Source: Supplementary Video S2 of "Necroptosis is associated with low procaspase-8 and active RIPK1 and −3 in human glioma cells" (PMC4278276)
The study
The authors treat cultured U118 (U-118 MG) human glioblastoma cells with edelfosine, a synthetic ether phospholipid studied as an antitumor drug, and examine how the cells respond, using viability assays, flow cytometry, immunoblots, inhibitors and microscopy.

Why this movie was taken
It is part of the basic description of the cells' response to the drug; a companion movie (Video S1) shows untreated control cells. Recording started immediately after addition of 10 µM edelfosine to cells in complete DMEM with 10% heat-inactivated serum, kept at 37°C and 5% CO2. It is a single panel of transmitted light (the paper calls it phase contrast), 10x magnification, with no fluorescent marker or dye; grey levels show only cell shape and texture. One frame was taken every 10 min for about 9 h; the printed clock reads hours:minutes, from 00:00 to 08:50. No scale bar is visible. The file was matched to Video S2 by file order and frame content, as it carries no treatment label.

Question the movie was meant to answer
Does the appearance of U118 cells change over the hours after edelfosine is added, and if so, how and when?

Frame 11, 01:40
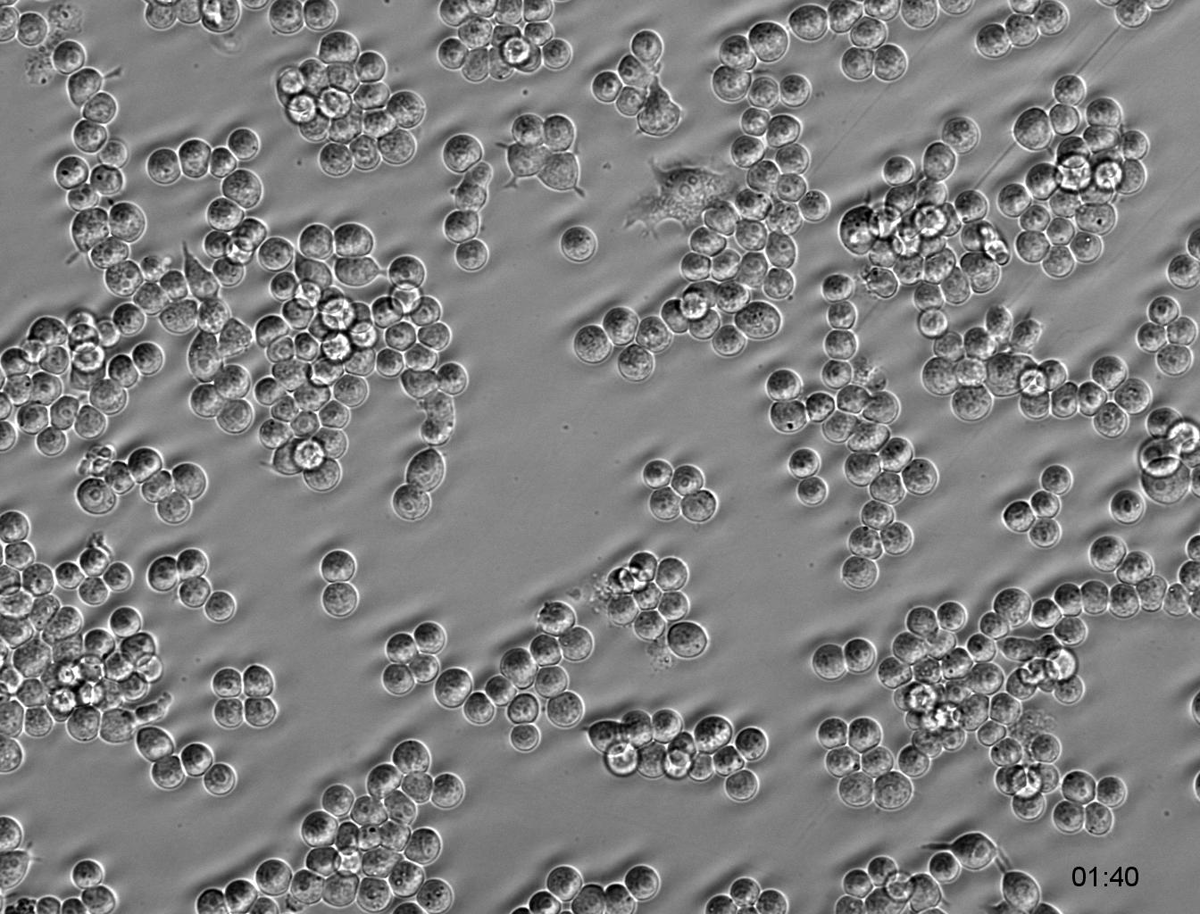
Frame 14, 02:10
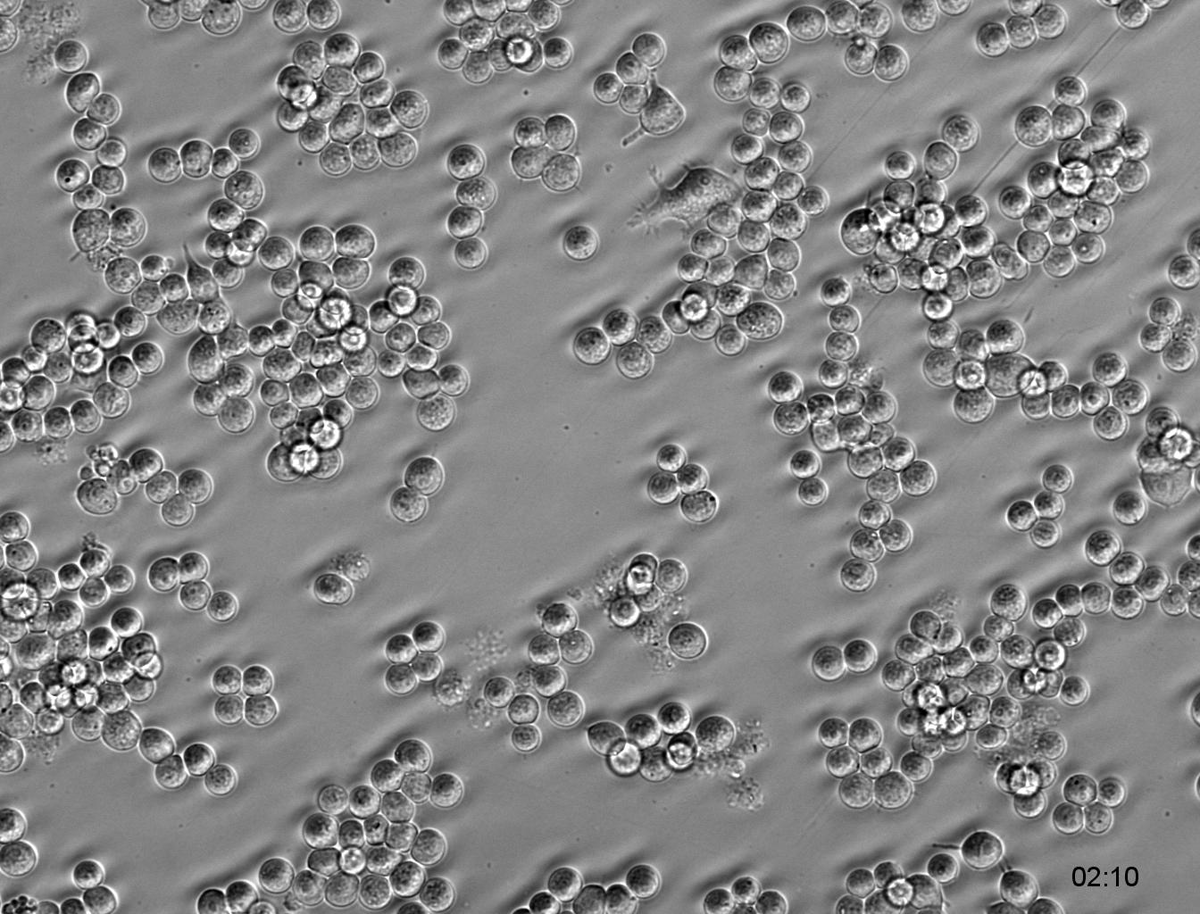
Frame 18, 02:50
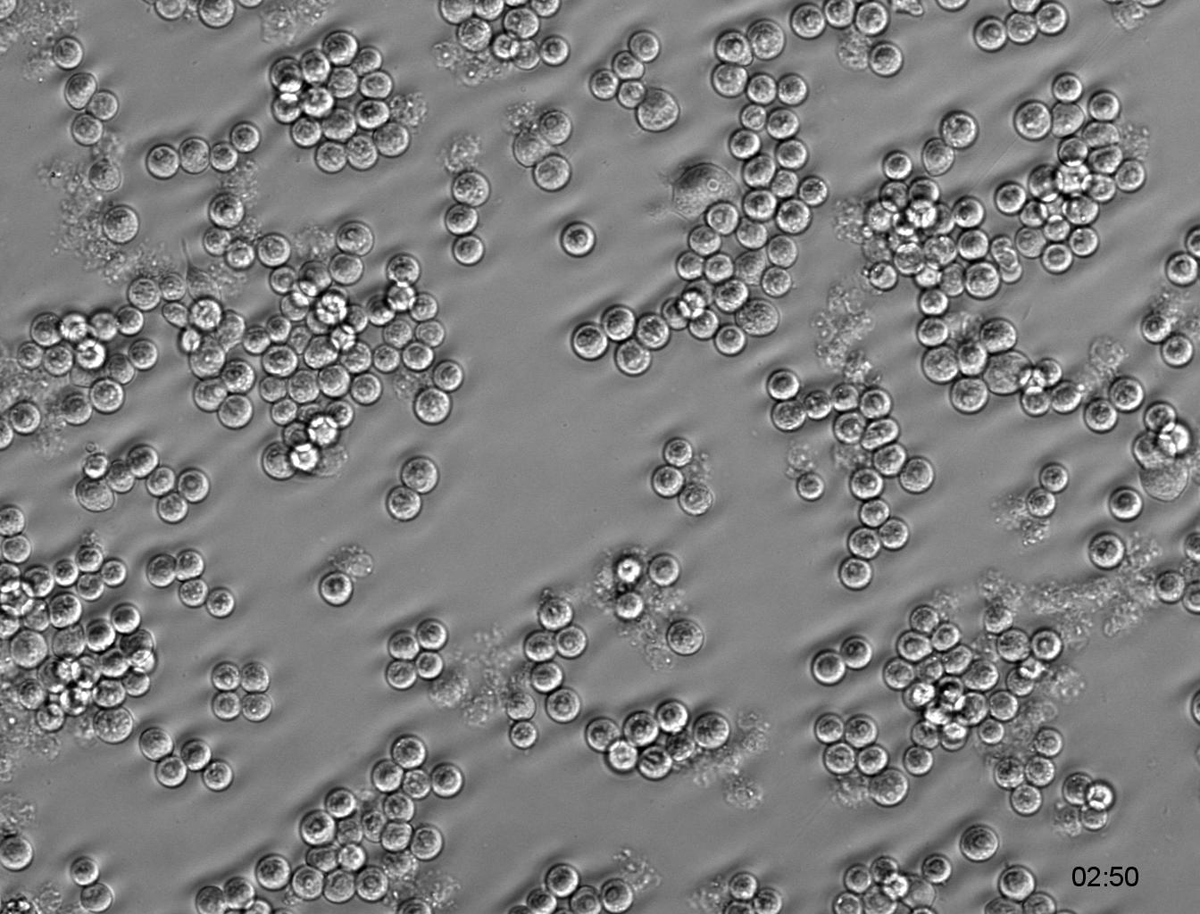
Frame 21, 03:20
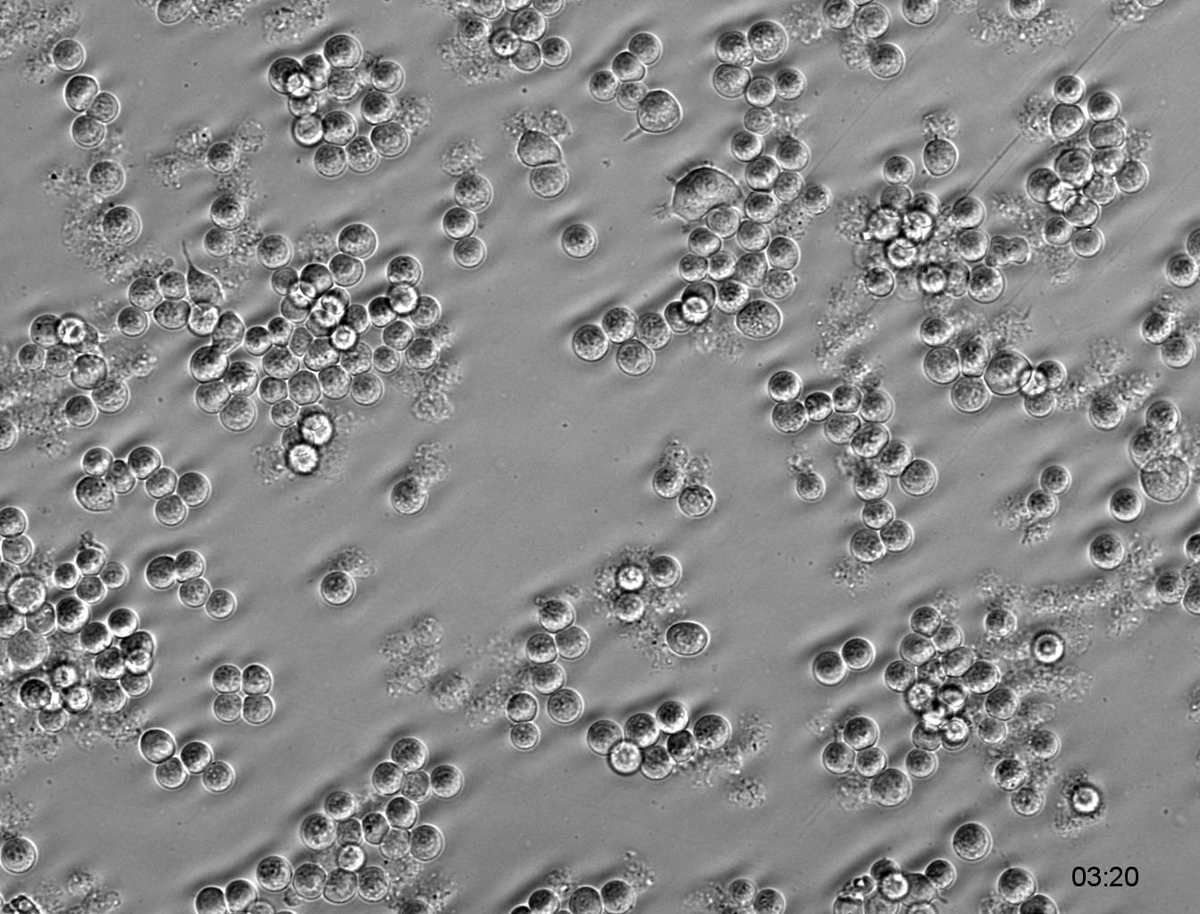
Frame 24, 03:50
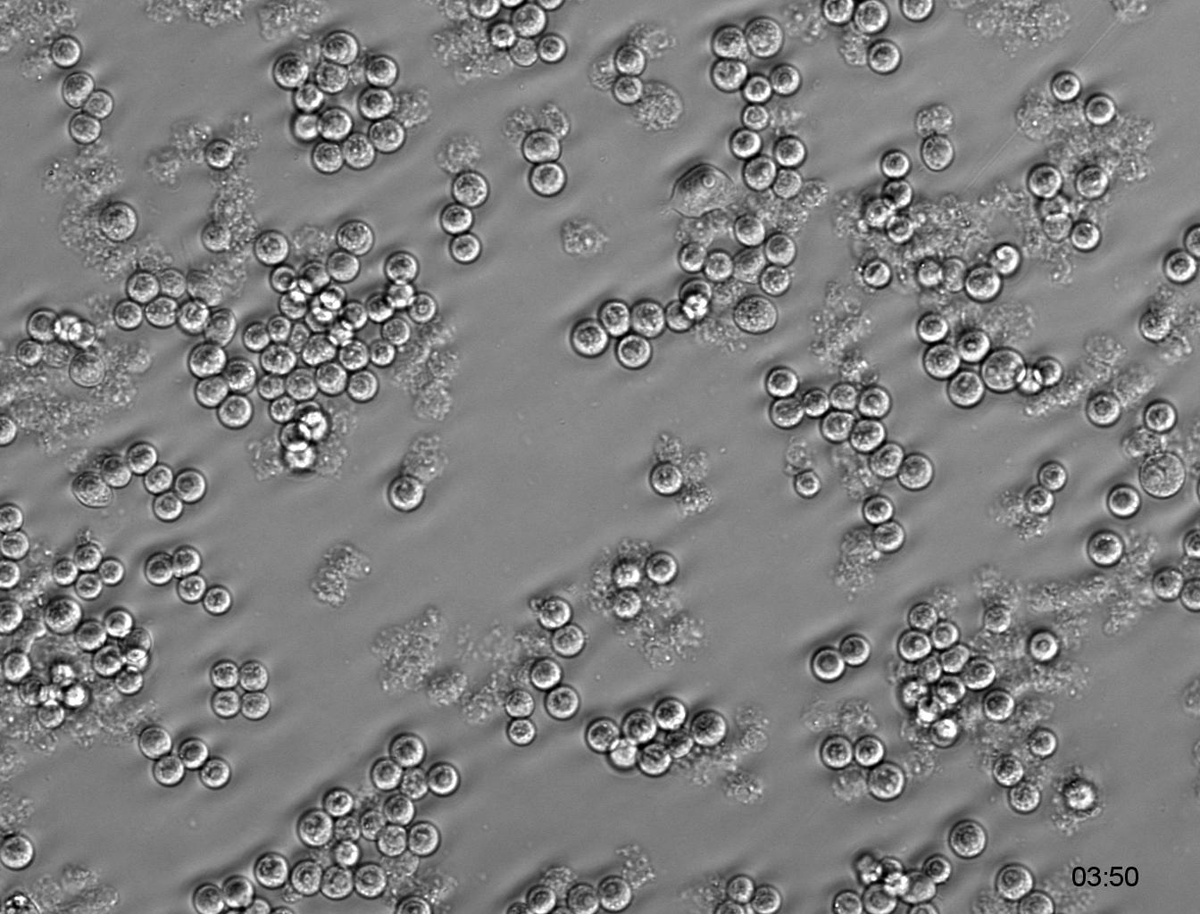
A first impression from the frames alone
After a lag of over an hour, cells fail abruptly and singly, becoming cell-sized granular ghosts with no lasting shrinkage, budding or ballooning beforehand. Seen: no widespread lysis before about 01:20. After that, sharp-edged round cells lose their boundary within about one 10-minute interval and become granular remains. Most do not first shrink or break into compact bodies. Established: apoptosis usually shows shrinkage and sustained blebbing, while necrotic forms lose plasma-membrane integrity, often after swelling. Inference: the plasma membrane fails past a threshold, and the lag suggests a slower step (drug accumulation, lipid or ATP failure, or a regulated necrotic programme) rather than instant detergent-like lysis. Prolonged ballooning, common in some regulated necrosis, is not obvious, though a brief swelling could fall between frames.

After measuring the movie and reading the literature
Drug-treated glioma cells burst abruptly after a delay
More than an hour and a half after edelfosine is added, rounded glioma cells begin to collapse into granular remnants, 64 of 112 clearly tracked cells within one 10-minute frame; the source paper already shows this as 'explosive death'.

What this movie cannot test comes first: there is no dye, volume measure or inhibitor in the imaged cells, and no second treated movie. Mechanism is therefore borrowed from the paper's other assays.

What is seen is clear. U118 cells withdraw their processes and round up over the first hour or so. In the one region checked frame by frame, the first new ghosts appear at about 01:40-01:50. Sharp-edged cells then become granular remnants. All four named example cells do so between consecutive frames, while neighbours stay sharp; the frequent focus jumps do not explain that.

I tracked 306 cells from 01:50. A strict filter left 112 deaths, median 03:45, most frequent at 03:00-03:50. Sixty-four of the 112 crossed from intact to ghost in one interval; 48 took two to four. The same rules gave one event among 412 control cells.

Two parts of the observation are weaker. 'Singly' is only half right: 12 of 52 touching pairs died within one frame of each other, against 9.7% by shuffling (p=0.004), and most are real on inspection. But this was post hoc and uncorrected, and the 90-180 pixel band leaned the other way. 'No shrinkage or ballooning' is not established for the population: one isolated cell stayed at 29-32 pixels before collapse after a larger first reading, and my population fit, too noisy to trust, leaned towards shrinkage.

The best explanation is delayed necrotic lysis. The paper supports a RIPK1/RIPK3-linked route through Nec-1, Nec-1s and RIPK3 silencing, and zVAD does not rescue the cells. Nec-1 was used at 200 uM, so direct lysis by the lipid past a threshold remains a rival.

One result goes against the first reader's single-step membrane failure. Propidium iodide enters 29% of cells by 60 min and 50% by 120 min, with LDH release near 10% at 3 h, whereas about 16% of raw tracks had collapsed by 3 h. Early leak before rupture, or damage during harvesting, would both do this; separate experiments cannot decide.

The paper already reports the finding. Its text describes membrane disruption and Fig 1B prints a strip, apparently of this same movie, labelled 'explosive death'. Leak followed by rupture is a known kind of event (PMC10657445). Only per-cell timing and a tentative neighbour synchrony remain, from one movie.

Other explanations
1. Direct detergent-like lysis at a per-cell dose threshold: for, membrane-active lipid, abrupt collapse; against, wide spread of times and protection by Nec-1 and RIPK3 silencing. About 20% as main cause.
2. Apoptosis then secondary necrosis: against, little early annexin-only staining, late low sub-G1, no zVAD rescue; for, the paper itself reports a minority, about 18% sub-G1 at 24 h, and the untrusted radius fit leaned towards shrinkage. About 5% as main cause.
3. Ferroptosis or NINJ1-type rupture: untested; contact-synchronous deaths are compatible, as are sister cells, local dose or mechanical pull. About 10%.
4. Focus or illumination artefact: excluded for the named cells; may lengthen some transitions.
5. Imaging stress or culture death: under 2%, control intact.
For the PI/collapse mismatch separately: harvesting for flow cytometry or experiment-to-experiment difference about 50%, true leak before rupture about 50%.

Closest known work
Nearest: PMC4278276 (source, opened, read in part): same cells, movie and event; nothing in the main finding is left as new, only per-cell collapse times and possible neighbour synchrony. PMC10657445 (opened, passages): dye entry and LDH release separate in NINJ1-deficient cells in secondary necrosis, and swelling activates NINJ1; same leak-then-rupture idea, but mouse cells, other triggers, and NINJ1 not required in necroptosis there. Abstract only, not opened: PMC5752838 (review of membrane changes in programmed death), PMC8991250 (another drug causing glioblastoma necroptosis), PMC4546490 (edelfosine causing caspase-dependent apoptosis in Ewing's sarcoma).

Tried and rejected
Circle voting alone counted ghosts as cells. Cell-contrast area fell 0.47 to 0.26 in treated and rose 0.64 to 0.74 in control, but the 'ghost' area was already 0.18 and 0.10 at frame 1, so it was not used. Raw step calls had about a quarter errors. Radius fit too noisy for any swelling or shrinkage conclusion; it leaned towards shrinkage (p=0.037). First control run returned nothing and was repeated. The strict death/survivor ratio is filter-biased and is not a survival estimate. Neighbour synchrony was not tested within matched local density, nor for sister cells.

